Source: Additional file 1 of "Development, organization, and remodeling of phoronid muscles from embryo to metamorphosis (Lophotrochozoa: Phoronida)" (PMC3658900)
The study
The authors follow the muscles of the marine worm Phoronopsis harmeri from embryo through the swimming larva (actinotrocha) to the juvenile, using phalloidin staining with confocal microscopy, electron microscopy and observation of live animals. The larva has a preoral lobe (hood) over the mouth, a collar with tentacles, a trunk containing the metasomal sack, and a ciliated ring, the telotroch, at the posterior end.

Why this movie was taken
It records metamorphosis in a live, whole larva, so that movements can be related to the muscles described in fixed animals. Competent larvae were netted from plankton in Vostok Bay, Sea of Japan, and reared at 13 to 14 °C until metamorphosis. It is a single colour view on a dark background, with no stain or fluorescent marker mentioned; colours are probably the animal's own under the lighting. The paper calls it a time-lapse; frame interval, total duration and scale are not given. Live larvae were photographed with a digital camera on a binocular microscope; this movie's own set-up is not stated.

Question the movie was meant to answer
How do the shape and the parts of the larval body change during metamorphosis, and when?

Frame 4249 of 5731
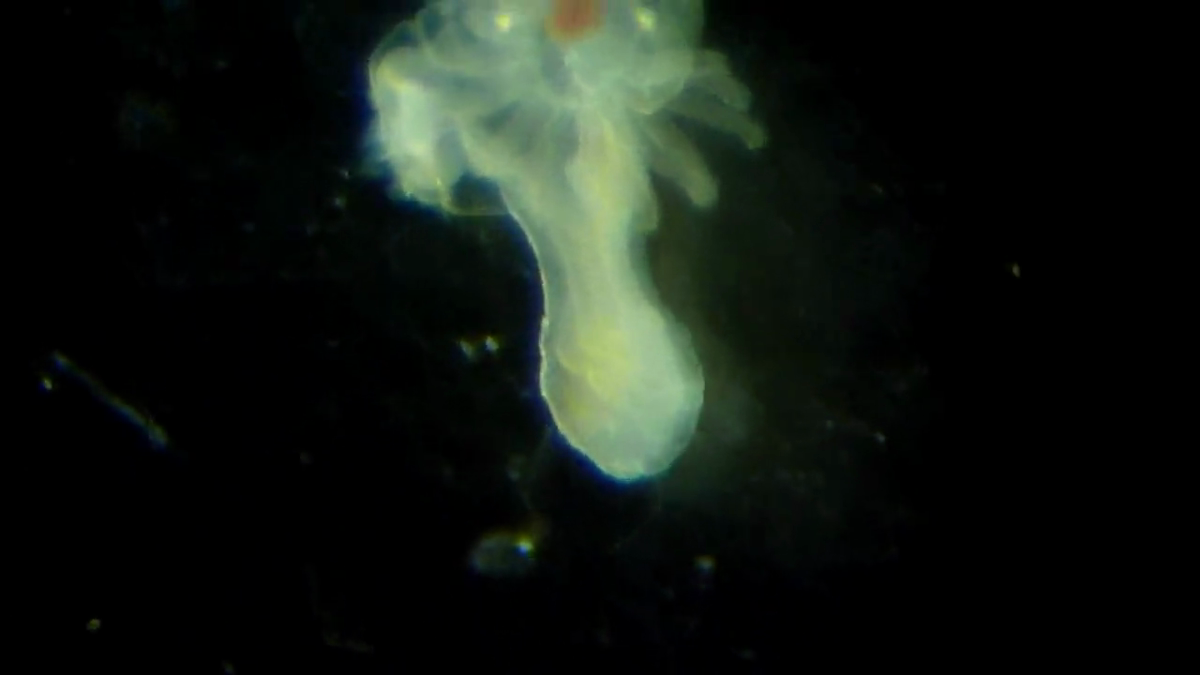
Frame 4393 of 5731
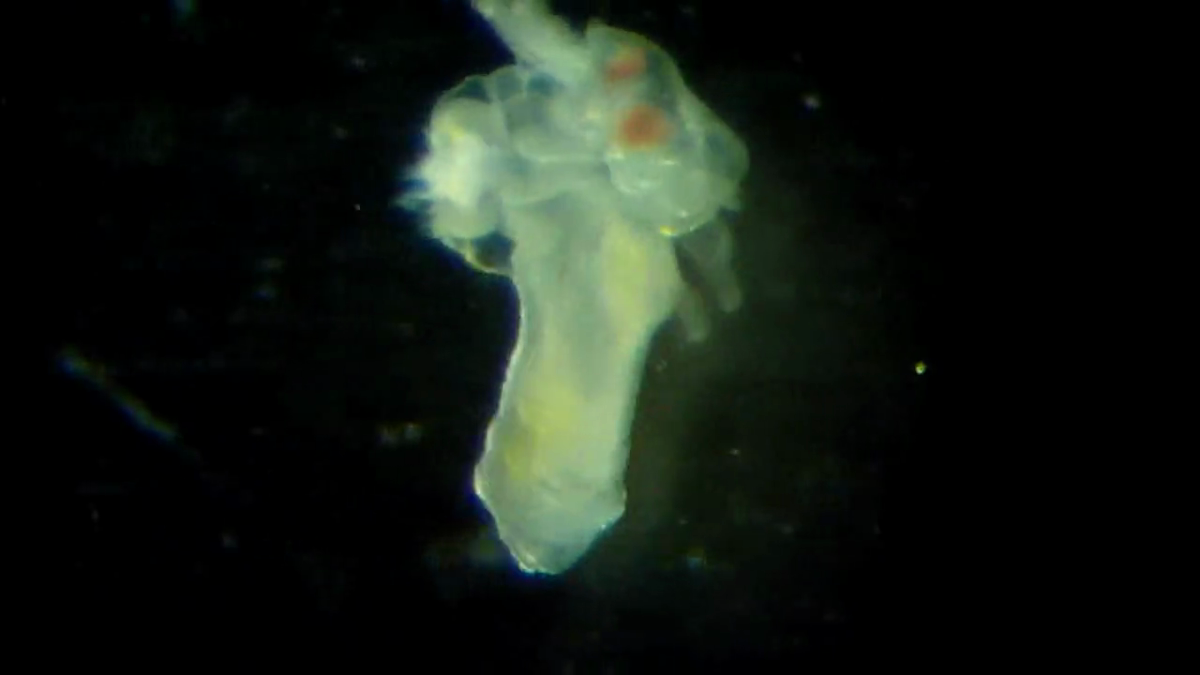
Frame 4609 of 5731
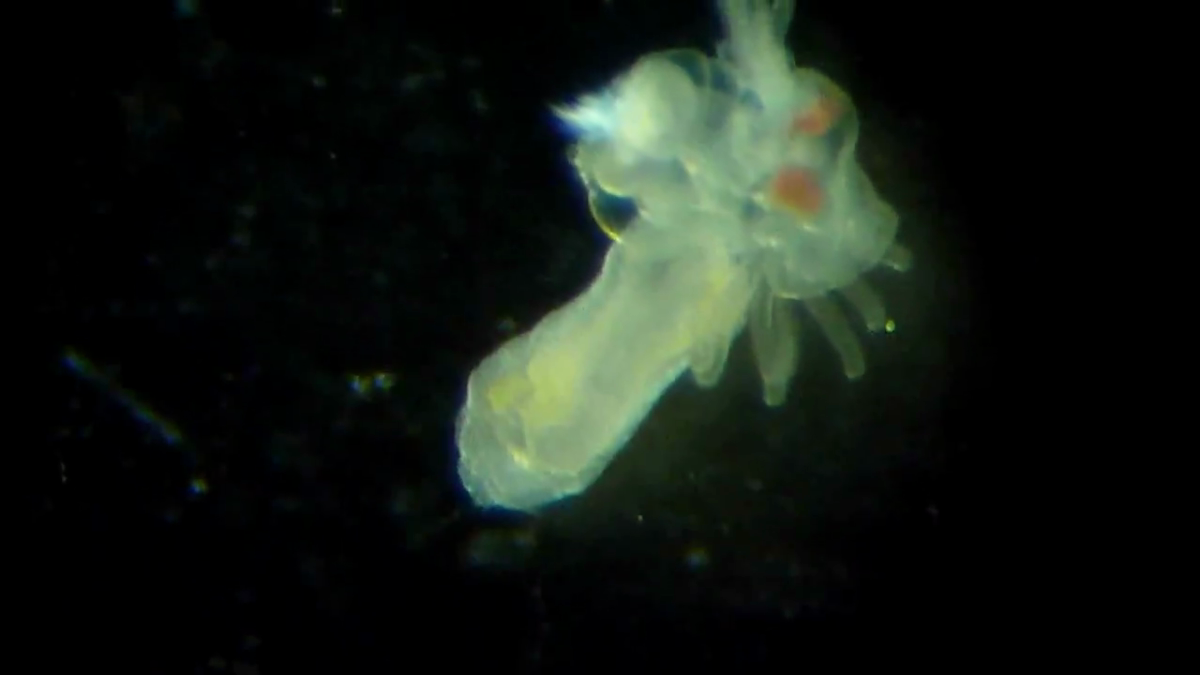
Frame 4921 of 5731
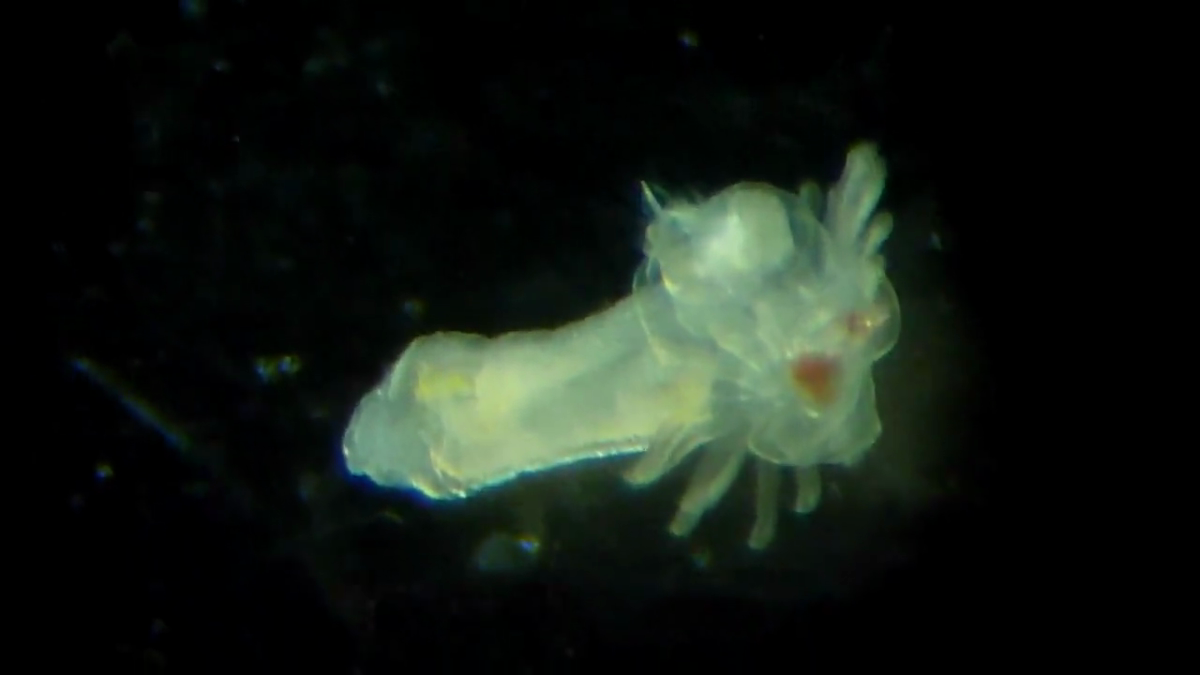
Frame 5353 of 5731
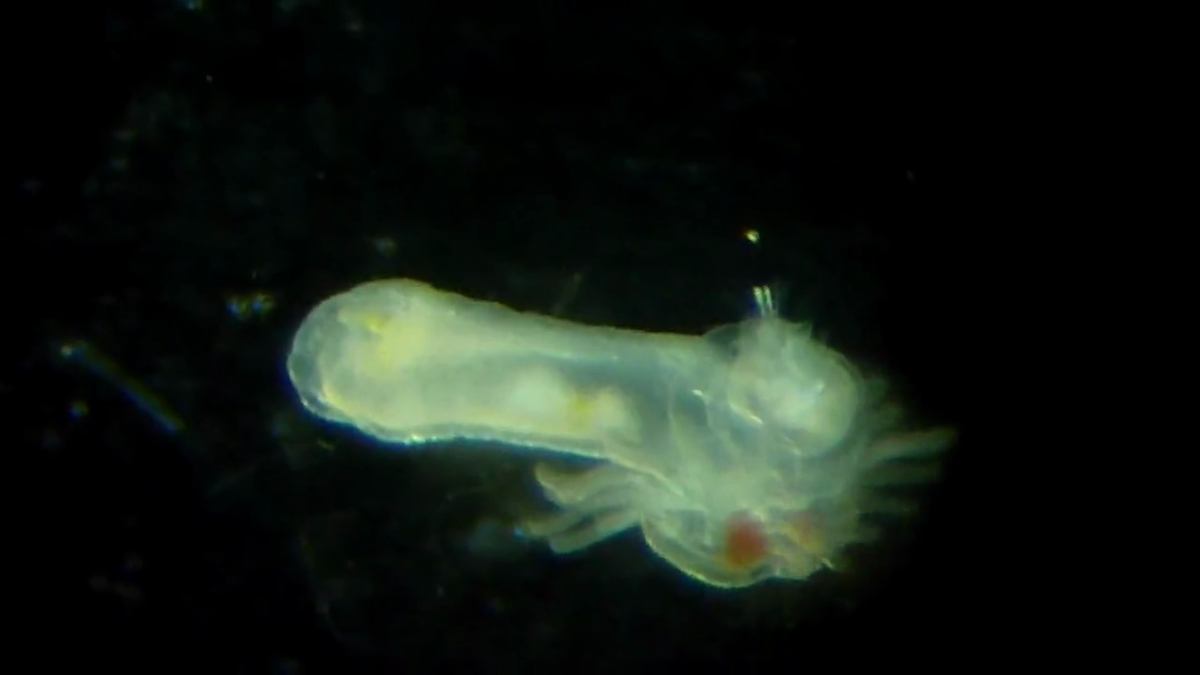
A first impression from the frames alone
The new trunk seems to repeat a set sequence: bulb, cylinder, then shouldered or pinched tip. Seen: a narrow neck with a bulbous end at 4249 gives way to a near-cylinder with shoulders at 4393. A bulb with a neck returns at 5234, evens into a cylinder by 5353, becomes angular at 5397 and carries a knob at 5561-5713. In both runs the bulb comes first and the tip shoulder follows after roughly 150 frames. Known: the sack end is the future ampulla, and its diameter changes during eversion (PMC4618516). Inference: circular muscle may contract at the base first and at the tip later. That would mean a base-to-tip wave, and so an early digging or pumping rhythm that works before the larval organs are lost. Two cycles in a rolling animal cannot establish a rhythm.

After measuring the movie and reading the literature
New trunk bulges and narrows, without fixed order
In one metamorphosing phoronid worm the newly everted trunk swells at its end and narrows again several times, as already described for this species, but the order and timing are not fixed and the one episode that seemed to run from base to tip is no more ordered than chance and coincides with a possible roll of the body.

When a phoronid larva metamorphoses, a pouch of its belly wall turns inside out and becomes the trunk of the worm; its far end is the ampulla. The first reader saw this trunk pass twice from bulb to cylinder to shouldered tip and inferred a base-to-tip contraction rhythm.

The tests that came out against it come first. There is no fixed order: shouldered or tapered ends precede both named bulbs (2 of 2), and the reader's stills skipped a further swelling between them. There is no fixed delay: 280, 150 and 130 frames from bulb to taper, with tapers 530, 320 and 260 frames apart. There is no wave overall: distant parts of the trunk do not follow one another better than phase-randomised data, and direction is inside the null at 3 of 3 thresholds and changes sign. The tests that could not be run are a second animal, a known frame interval, true roll correction, and sediment or flow markers.

The shapes themselves are real in this one animal. Widths in 245 of 245 kept frames show a bulb and neck at about 4221-4251 and 5201-5231, near-cylinders between, and a grooved clear cap at 5541-5711.

The strongest case for a travelling movement is 1 of 3 bulb episodes. A swelling peaks near the base at 5051-5071 and near the tip at 5211-5221 at all three thresholds, and a narrowing follows from base (5241-5321) to tip (5351-5371). But the swelling steps between two zones rather than glides, directionless surrogates contain a base-to-tip narrowing in 82-86% of runs and both movements in 66-70%, and an apparent swelling in the opposite direction follows at 5311-5451. The gut also shifts sideways most during 4960-5231, and its position covaries with base width (r = 0.46), so a roll may contribute; the gut could equally be moved by contraction. In-plane turning does not track tip change (r = 0.11).

The best account is irregular shape change of a fluid-filled tube with partly independent base and ampulla. Muscle as cause is inferred: the sack carries musculature that becomes the juvenile trunk-wall muscle. Fluid exchange is only weakly supported (r = -0.32).

The movements are already known. The nearest paper opened, PMC4026883, describes strong contractions of ampulla and anterior body with coelomic flow at eversion; PMC4618516 reports repeated ampulla diameter changes used for digging. The source paper shows the zones in Fig. 11A but, in the passages read, no diameter changes. What remains is one unproven episode in one animal.

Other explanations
1. Real, repeated base-to-tip peristalsis (about 7%): 1 clean episode of 3 bulb episodes. The first run has base (4231-4261) before tip (4501-4521), but the middle is threshold-dependent; the detector flags it at only 1 of 3 thresholds, in the longer window alone. The 4600-5080 stretch is near-simultaneous over the head-anchored mid-trunk. Opposite-direction swelling is flagged at 5311-5451 at 3 of 3 thresholds. Against.
2. Change of view as main cause (about 15%): in-plane turning does not track tip change (r = 0.11). Long-axis roll cannot be measured directly; the gut-offset proxy changes most in 4960-5231 (0.049 of its total range 0.065), just when the cleanest episode starts, against 0.015 in 4231-4540. The gut can also move by contraction, so the proxy is ambiguous. A simultaneous 193 px bulb and 145 px neck is hard to make by rolling a uniform round cylinder, but a flattened trunk is not excluded.
3. Knob as anatomy: the ampulla set off by a furrow, as in source Fig. 11A. Compatible with the best explanation; not separately tested.
4. Camera or animal jumps: explain sudden changes only.
5. Digging or pumping: untestable here, no sediment or flow marker.

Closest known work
Nearest: PMC4026883 (opened, passages), same species and stage; its Movie 1 caption names eversion, 'strong contractions of the ampulla and anterior portion of the body' and active movement of coelomic fluid. Same: the two contracting regions right after eversion. Different: no order, timing or measurement. PMC4618516 (opened, passages): the distal end of the sac repeatedly increases and decreases in diameter, and this enables digging; real-time videos of 4-h juveniles. Same: repeated swelling and digging idea. Different: no base-to-tip order. PMC3658900 (source, opened). Left as new: only measured widths in one animal, and an unproven base-to-tip episode.

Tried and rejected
The first kymograph script returned nothing and was rewritten. Fixed sequence: rejected by the skipped frames and by delays. Global wave: lag correlation with surrogates, complex PCA, 2D direction energy, with synthetic controls (12 px waves give 0.85 base-to-tip and 0.17 tip-to-base); not found. Local event detector: it recovers 3 of 3 noise-free synthetic cycles in each direction, but real events are not rarer than chance, so my earlier reading of one episode as a clear base-to-tip run is withdrawn. Head-anchored coordinates keep the order of that episode. Roll proxy from gut position, 77 frames: offset against tip r = 0.39, base r = 0.46; signed rates 0.23 and 0.33; absolute rates 0.11 and 0.40; the blood-mass separation could be read in too few frames to use. Limits: few cycles, low power; tentacles enter the mask beyond about 200 px; head partly out of frame near 4250; roll uncorrected; no replicate.

